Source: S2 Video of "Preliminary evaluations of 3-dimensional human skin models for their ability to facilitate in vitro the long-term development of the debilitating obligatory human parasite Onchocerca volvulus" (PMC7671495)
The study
The authors culture fourth-stage larvae (L4) of the filarial worm Onchocerca volvulus with engineered human skin or adipose tissue, and compare their growth and motility with those in a 2-D culture over human endothelial cells.

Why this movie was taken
It shows the direct-contact adipose setup. Aggregates of human bone marrow mesenchymal stromal cells (hMSCs), differentiated towards fat cells for 3 weeks, sit on the porous membrane of a culture insert; 14-day-old L4s were added to the same insert. Undifferentiated hMSCs are also present on the membrane. Single-panel transmitted-light view, no fluorescent marker described. The paper's still of this setup labels the porous membrane, a larva and an adipose aggregate; the movie itself has no labels. Day of culture, frame interval and scale are not given for the movie.

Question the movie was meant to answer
How do the larvae look and behave when cultured in direct contact with the adipose tissue model, and how do they relate physically to the cells around them?

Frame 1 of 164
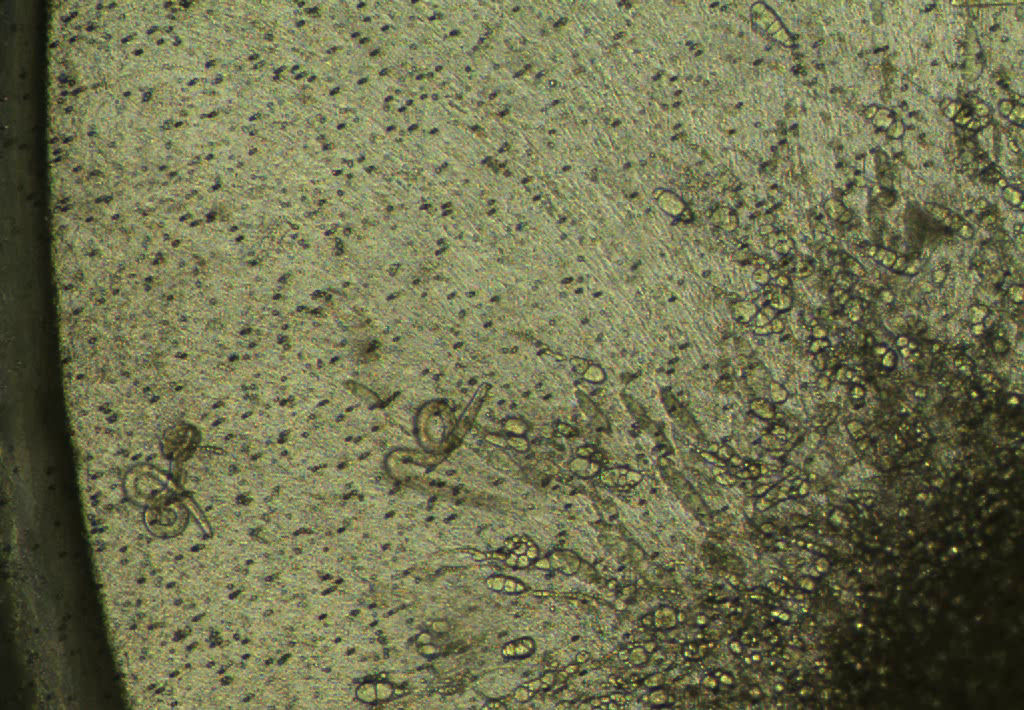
Two living partners share this insert: human stromal cells turned towards fat, and fourth-stage *Onchocerca volvulus* larvae. In the human host, larvae mature in subcutaneous tissue and become enclosed in nodules. The culture asks whether fat-like cells can supply some of that setting, through nutrients, secreted signals or a surface to move against.

The adipose aggregate is the dense mass that blocks the light, and it thins at its margin into separate rounded cells. These cells are packed with highly refractile droplets, as expected of stored lipid, so differentiation has clearly progressed, though droplets are of several sizes and many cells hold more than one. Fine parallel streaks across the membrane probably mark elongated, undifferentiated hMSCs lying side by side; the scattered dark specks are probably membrane pores.

Larvae lie on the open, cell-covered membrane rather than in the aggregate. One tangle, which could hold more than one animal, is tightly looped near the insert wall. Another larva is coiled beside the outermost lipid-filled cells, and part of its body blurs out of focus, so it spans some depth, perhaps among or beneath the cells. Their smooth, bent bodies look intact, but one frame cannot show whether they are moving, attached or trapped.

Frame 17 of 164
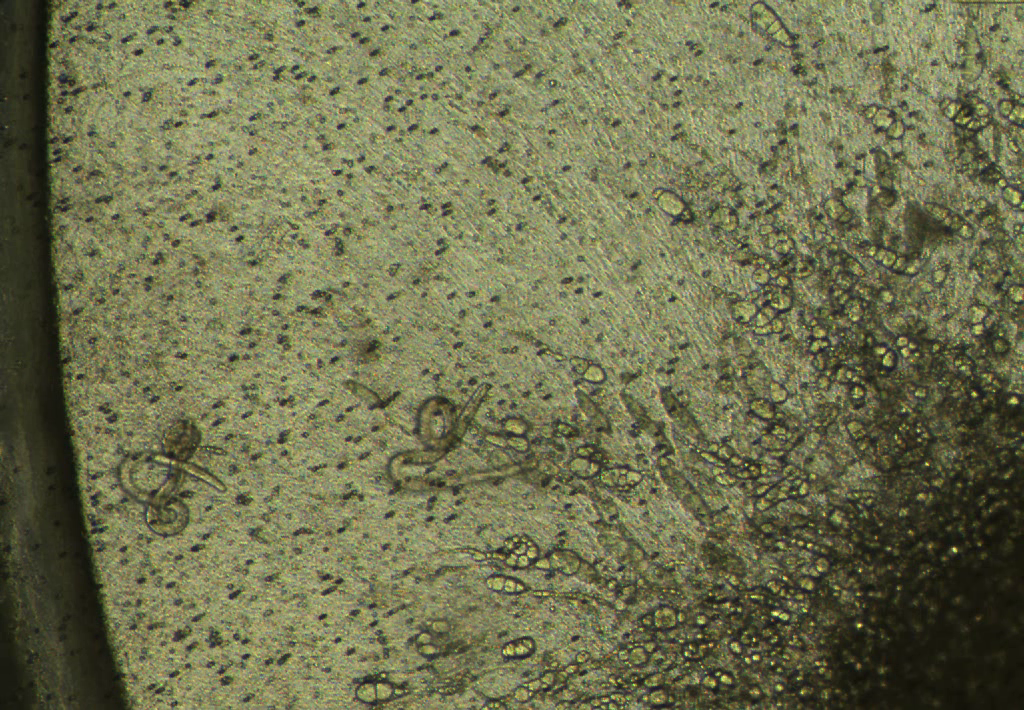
Both larvae are alive and bending, which answers what the first frame could not. The larva beside the lipid-filled cells keeps its coil and one pointed end almost in place, while its other, long end gradually sweeps sideways towards those cells and comes into better focus. Because that end moves freely in depth without visibly shifting any fat-like cell, it probably lies in the medium above the cell layer, so my suggestion that it runs among or beneath cells now looks less likely.

The larva near the insert wall stays quiet for most of the interval, then swings its tapered free end outward late and quickly, while the dark, rounded knot beside it stays put.

In nematodes generally, such bends come from longitudinal body-wall muscle shortening on one side against the pressurised body and elastic cuticle. Here they reposition the ends without carrying either animal forward. Whether the still regions are held by something or simply resting is unclear.

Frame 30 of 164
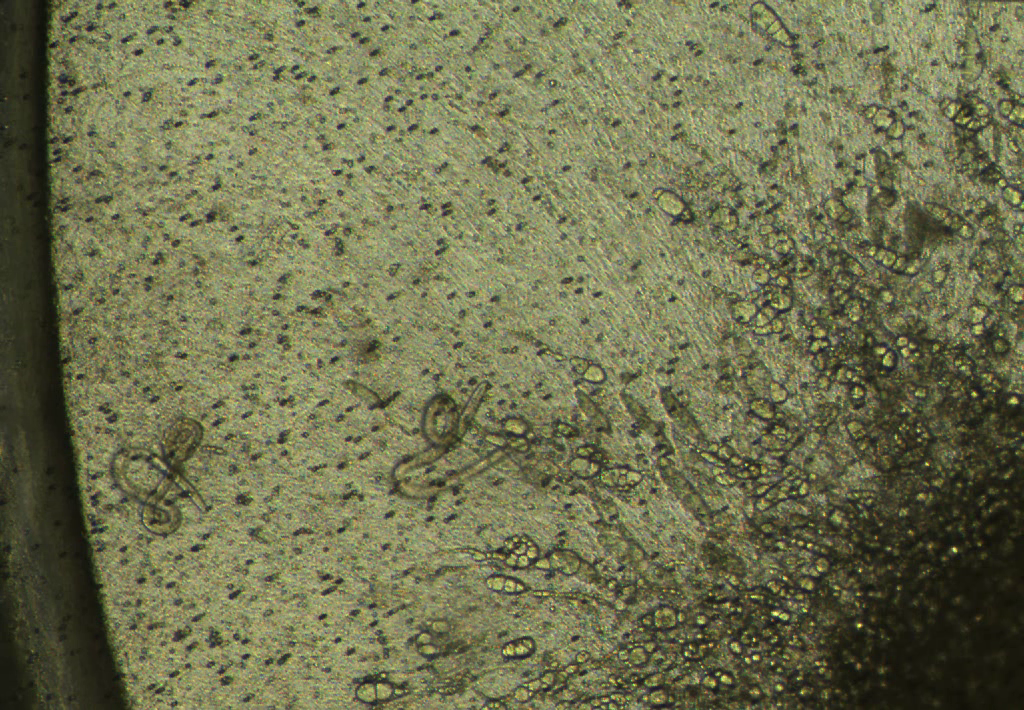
Both larvae keep flexing in place, and the one beside the lipid-filled cells now brings its long end up against, or across, the outermost of them. The end swings in gradually while the bend behind it tightens and the coil becomes narrower and more oval, so muscle is probably active along much of the body. Its pointed end hardly shifts. The fat-like cells stay where they are, so they are well anchored, or the larva passes over them with little force; this view cannot separate touch from overlap in depth.

The larva near the insert wall swings its tapered end back towards its lower coil. As it does so, the dark knot resolves into a loop of smooth, tubular body, so that knot, which I described as staying put, is probably part of the moving animal.

Neither larva travels, and nothing here shows attraction to the cells: the sweep could be undirected flexing.

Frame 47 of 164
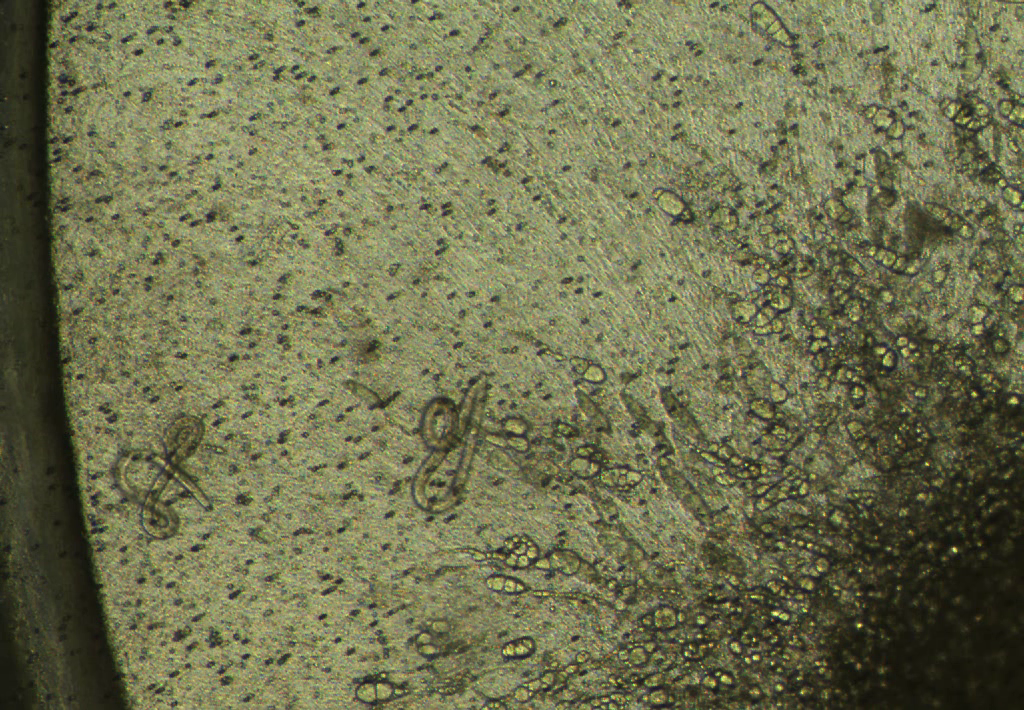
The larva beside the lipid-filled cells sweeps its long end on past them. The end keeps turning the same way as before: it crosses the outermost cell pair slowly at first, then swings clear fairly quickly and comes to lie alongside, then across, its own other end. The curve behind it closes into a hairpin and shifts slightly towards the aggregate, while the coil holds its place. Body-wall muscle is probably shortening along the inside of that curve as the opposite side relaxes, so a local bend carries the whole straight segment round like a lever.

The fat-like cells the end crossed stay in place, with no visible tug or deformation as the larva leaves. Any contact was therefore brief and not firmly adhesive, or the end only passed above them. Because the end continues through the cells' position as part of one sweep, without turning back to them, undirected flexing explains it better than attraction to fat.

The larva near the insert wall changes less: its upper loop opens slightly and its tapered end shifts a short way. Its bends do not mirror those of its neighbour, which argues against a shared disturbance of the medium moving both.

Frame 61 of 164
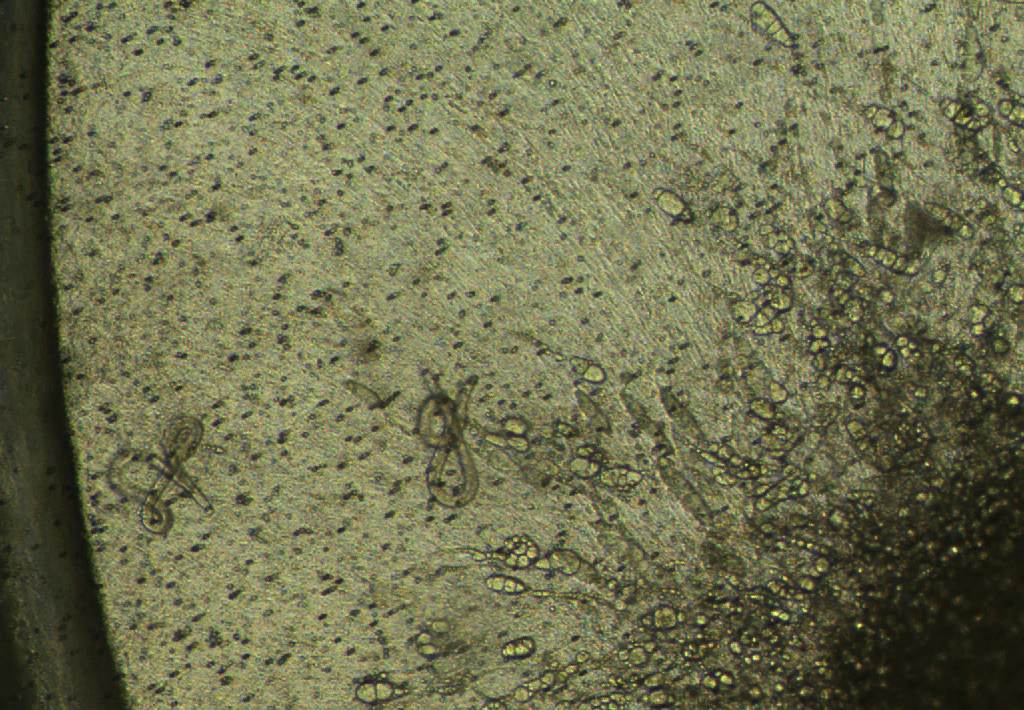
The larva beside the lipid-filled cells carries its bend further. Its long end starts slowly, swings across its other end and continues over or under the coil to the far side, away from the fat-like cells. Behind it, the open hairpin closes into a teardrop loop that bulges towards the aggregate, giving a figure of eight. Probably muscle on the inside of this curve is still shortening, continuing the one-way sweep. The body crosses itself without visibly snagging, so it has some room in depth, consistent with lying above the cells; the coil and pointed end hardly move.

The larva near the insert wall also bends: its outer arc bows towards the wall and its lower coil tightens, while its tapered end stays put. The two animals again bend in different ways, and the neighbouring fat-like cells stay still, so their own muscle activity remains the better explanation than flow.

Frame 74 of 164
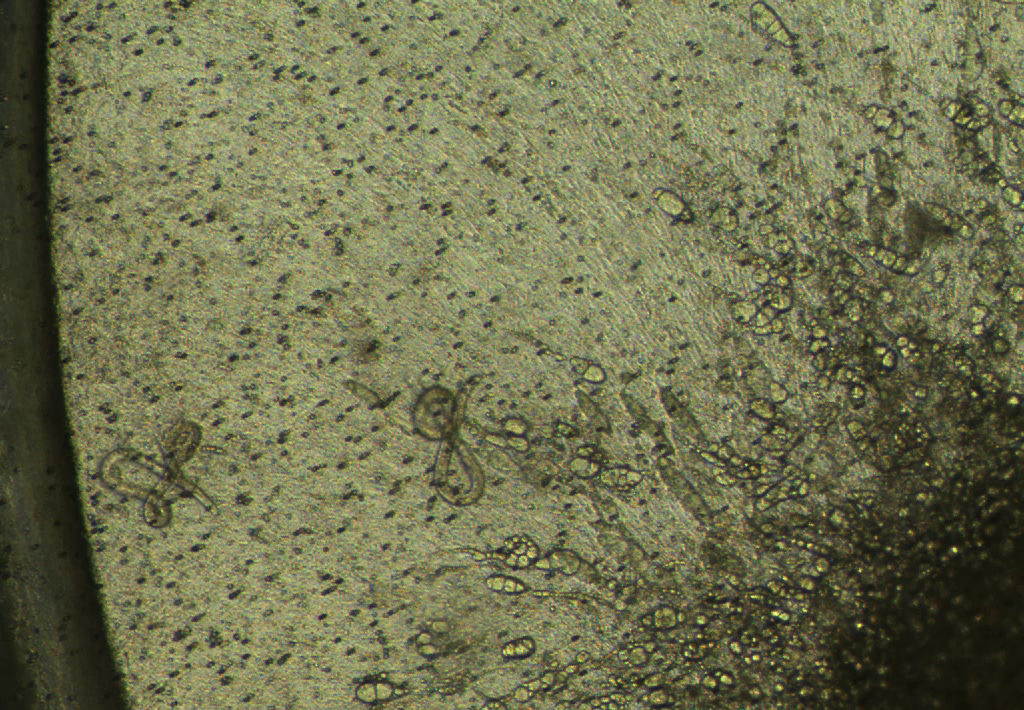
The larva beside the lipid-filled cells nearly halts its sweep and instead reshapes its coil. The long end still projects past the coil on the side away from the fat-like cells, but it becomes faint, so it has probably tilted out of the focal plane; a curl at its very tip cannot be excluded. The coil grows rounder and denser where the body crosses it, and shifts by about a third of its width away from the loop behind. That loop narrows and leans slightly towards the aggregate. Muscle activity has therefore probably moved from the loop that drove the sweep into the coil next to the animal's other end, while the pointed tip beyond the coil stays almost still.

The larva near the insert wall continues its slower bend: its outer arc pushes further towards the wall, lengthens and comes into sharper focus, so it is also shifting in depth. Its upper loop looks more compact and its tapered end hardly moves.

Both animals therefore remain active, yet neither travels. The fat-like cells show no displacement, and this larva's long end now points away from them, giving no sign of attachment.

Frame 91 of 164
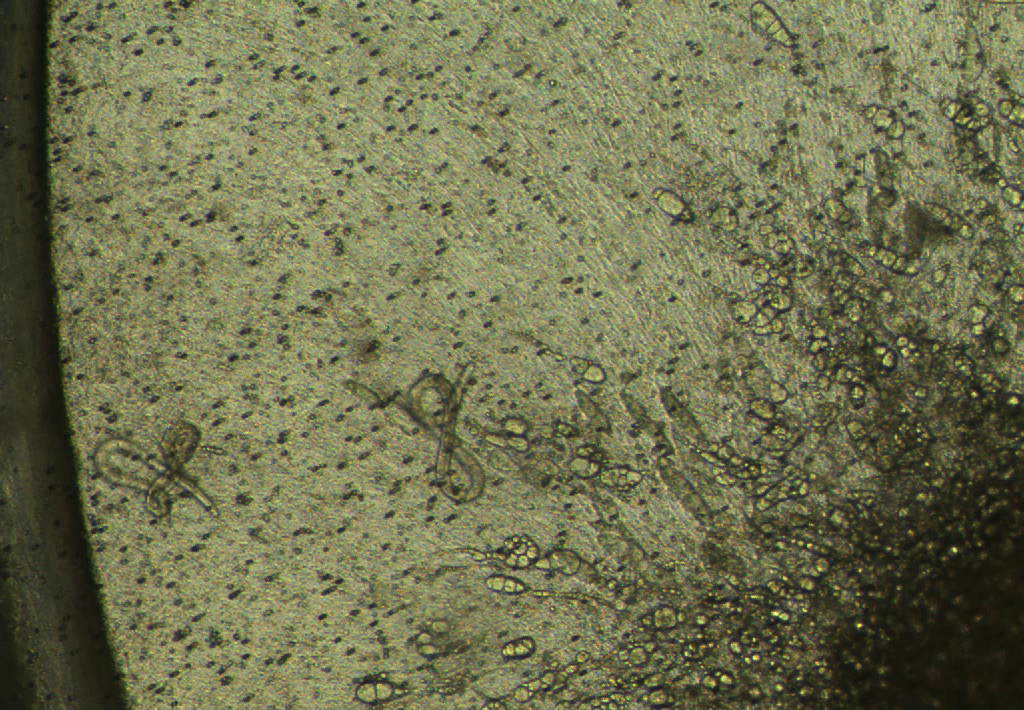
The larva beside the lipid-filled cells resumes the sweep of its long end, which swings further away from the fat-like cells. The end stays blurred at first, projecting beside the coil; late in the interval its straight limb becomes traceable from the lower loop, past the edge of the coil and away from the adipose side. It is therefore still turning the same way as when it crossed the body, and probably lies at a different depth from the coil. The coil opens into a clearer ring about midway, as the limb moves off its centre and one-sided muscle shortening there perhaps eases. The pointed end beyond the ring, quiet until now, straightens and sharpens, so it has probably tilted into focus. The lower loop narrows only slightly.

The larva near the insert wall pushes its outer arc a little further towards the wall. Its tapered end straightens and sharpens early, and its lower coil becomes smaller late.

Neither larva travels, and the nearby fat-like cells stay put. Sustained bending over one spot shows continuing neuromuscular activity, but not a response to fat.

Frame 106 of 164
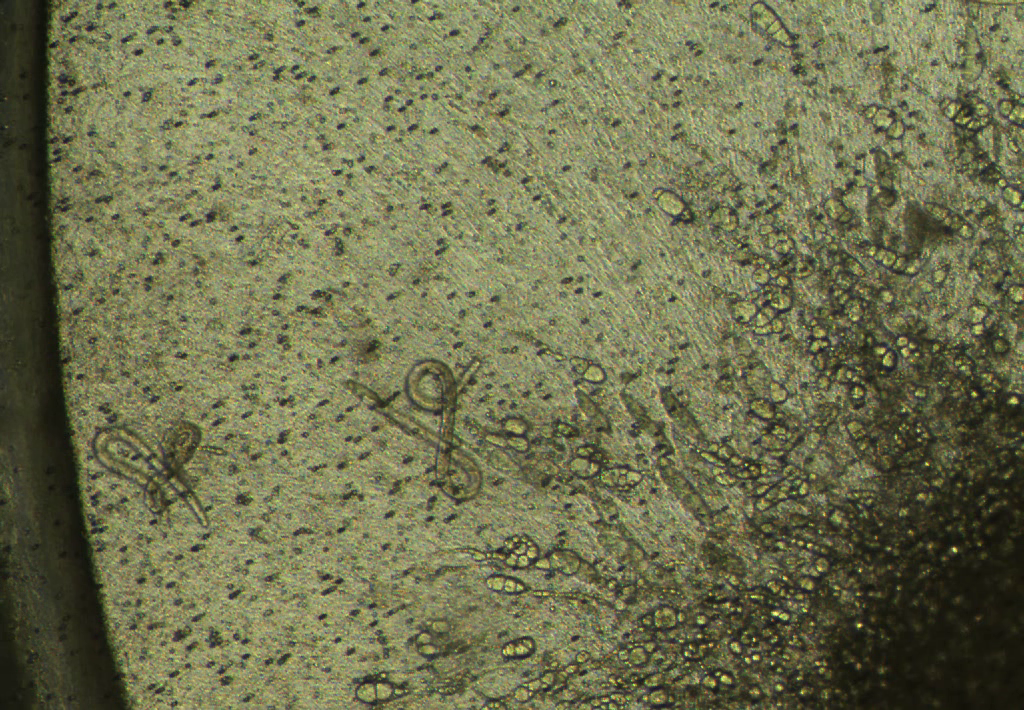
The larva beside the lipid-filled cells brings its long end down into focus as a straight limb, so the sweep can now be followed without a gap: this limb is the end that earlier reached the fat-like cells, now turned away from them through nearly half a circle. The body runs from this end along the limb, round the lower hairpin, up into the ring and out as the short pointed end. The ring is thus a full turn close to the short end, and the hairpin is the bend that levered the long end round.

Midway through the interval, as the limb sharpens, the ring shifts off it by about a third of its width and then stays round and sharply outlined. Holding such a turn probably takes sustained one-sided muscle shortening against the pressurised body. The tip of the long limb reaches a dark, angular object on the membrane, which does not move and is probably debris or a cell fragment.

The larva near the insert wall draws its outer arc into a narrower, sharper hairpin, while its tapered end swings slightly towards the wall and extends.

The lower hairpin and nearby fat-like cells stay nearly still, so this bending again produces neither travel nor visible pull on the cells.

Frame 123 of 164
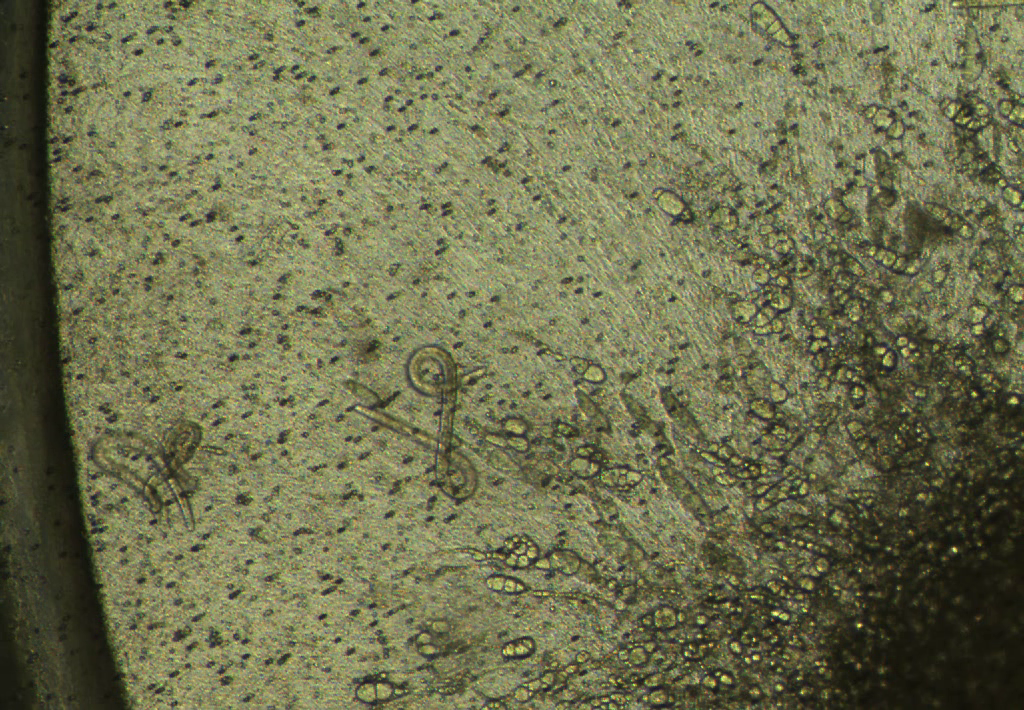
The larva beside the lipid-filled cells tightens its ring early, then holds it. With the inner space nearly closed, the ring looks like a compact spiral, so one-sided muscle shortening has probably strengthened there. The short end beyond it swings to lie flatter and closer to the ring. At the other end of the body, the long limb straightens and moves sideways a little further, and late in the interval its blunt tip slides clear of the dark, angular object. That object stays put, so it is debris or a cell fragment rather than part of the larva, and it does not hold the tip.

The larva near the insert wall gradually swings and curves its tapered end towards the wall. Its outer hairpin then blurs quickly while the neighbouring loop stays sharp, so that part has probably tilted out of the focal plane, as an animal with free depth around it could do.

The fat-like cells remain undisturbed, and neither larva travels.

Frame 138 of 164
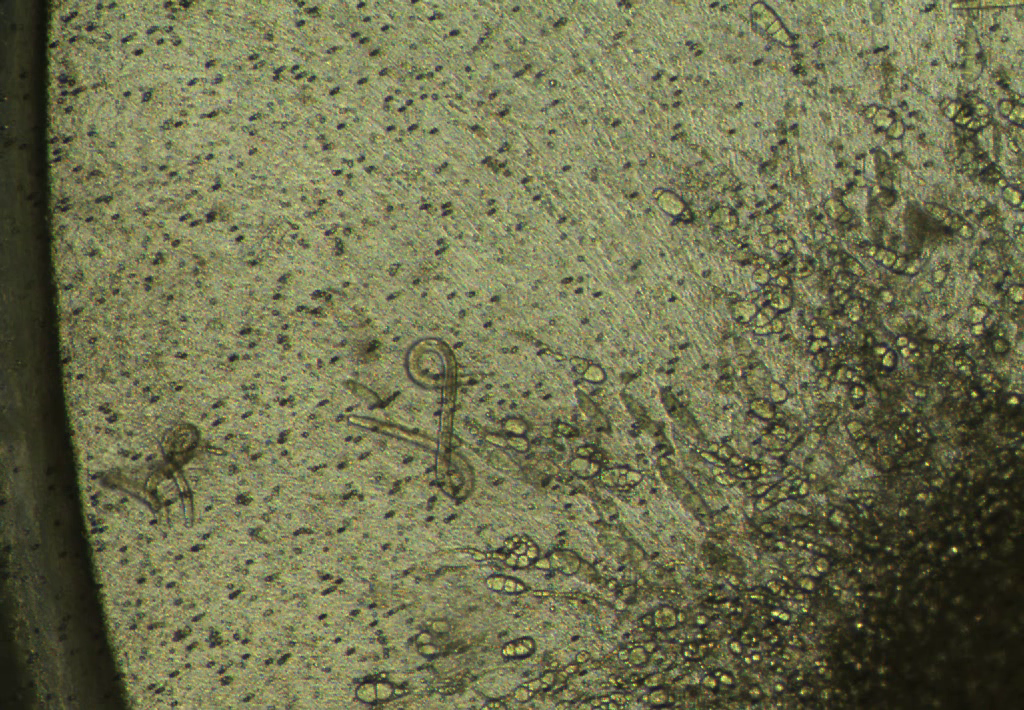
The larva near the insert wall bends strongly out of the plane of the membrane, at two places. Its outer hairpin blurs progressively and then, late and quickly, its upper arc drops from view, leaving a short, dark, unfocused stub. Light probably now passes lengthwise through a body segment rising into the medium, though folding behind the rest of the animal is also possible. At the same time a second blurred segment lengthens on the adipose side of the compact loop and turns upward beside it. This is probably the body end that belongs to the loop, lifted off the membrane and swinging round. The loop itself stays in place and the tapered end only straightens slightly, so both ends of this animal can now be told apart, and both bending regions have free space around them.

The larva beside the lipid-filled cells relaxes its ring a little, reopening the inner space, while its short projecting end fades, probably by tilting in depth. Its straight limb swings slowly, carrying the blunt tip further from the angular object.

The fat-like cells again stay still, and neither larva travels.

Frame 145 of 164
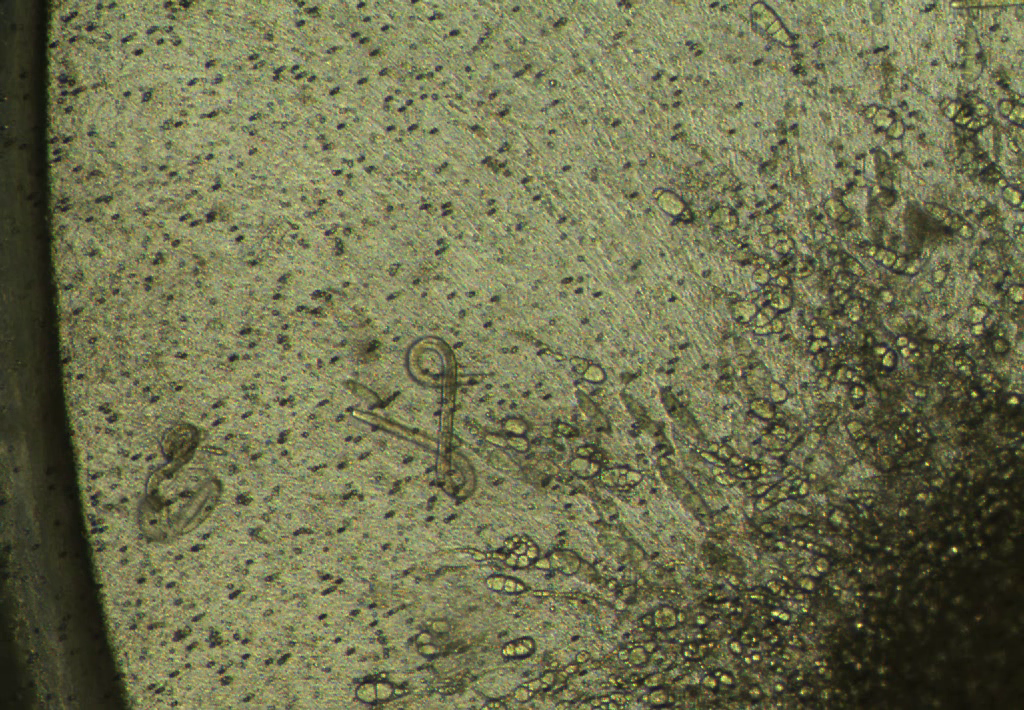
The larva near the insert wall swings its out-of-plane segment back across its own body, the largest posture change of this interval. The dark stub first shortens and blurs further, then turns away from the wall. Late and quickly, it gives way to a broad, still unfocused U-shaped bend that opens on the adipose side. The slender limb beside it is no longer separately visible, so it has probably been carried into this bend or lies beneath it. The return of a long body outline supports the idea that the stub was a segment seen nearly end-on.

Muscle shortening has probably shifted to another side of the body, rotating the segment through the medium. The compact loop stays over its spot and serves as a pivot, but it is not inert: the blurred end that rose beside it continues round and now lies faintly against its adipose-side edge.

The larva beside the lipid-filled cells nearly pauses: its ring holds and its projecting end becomes slightly clearer. The fat-like cells stay still.

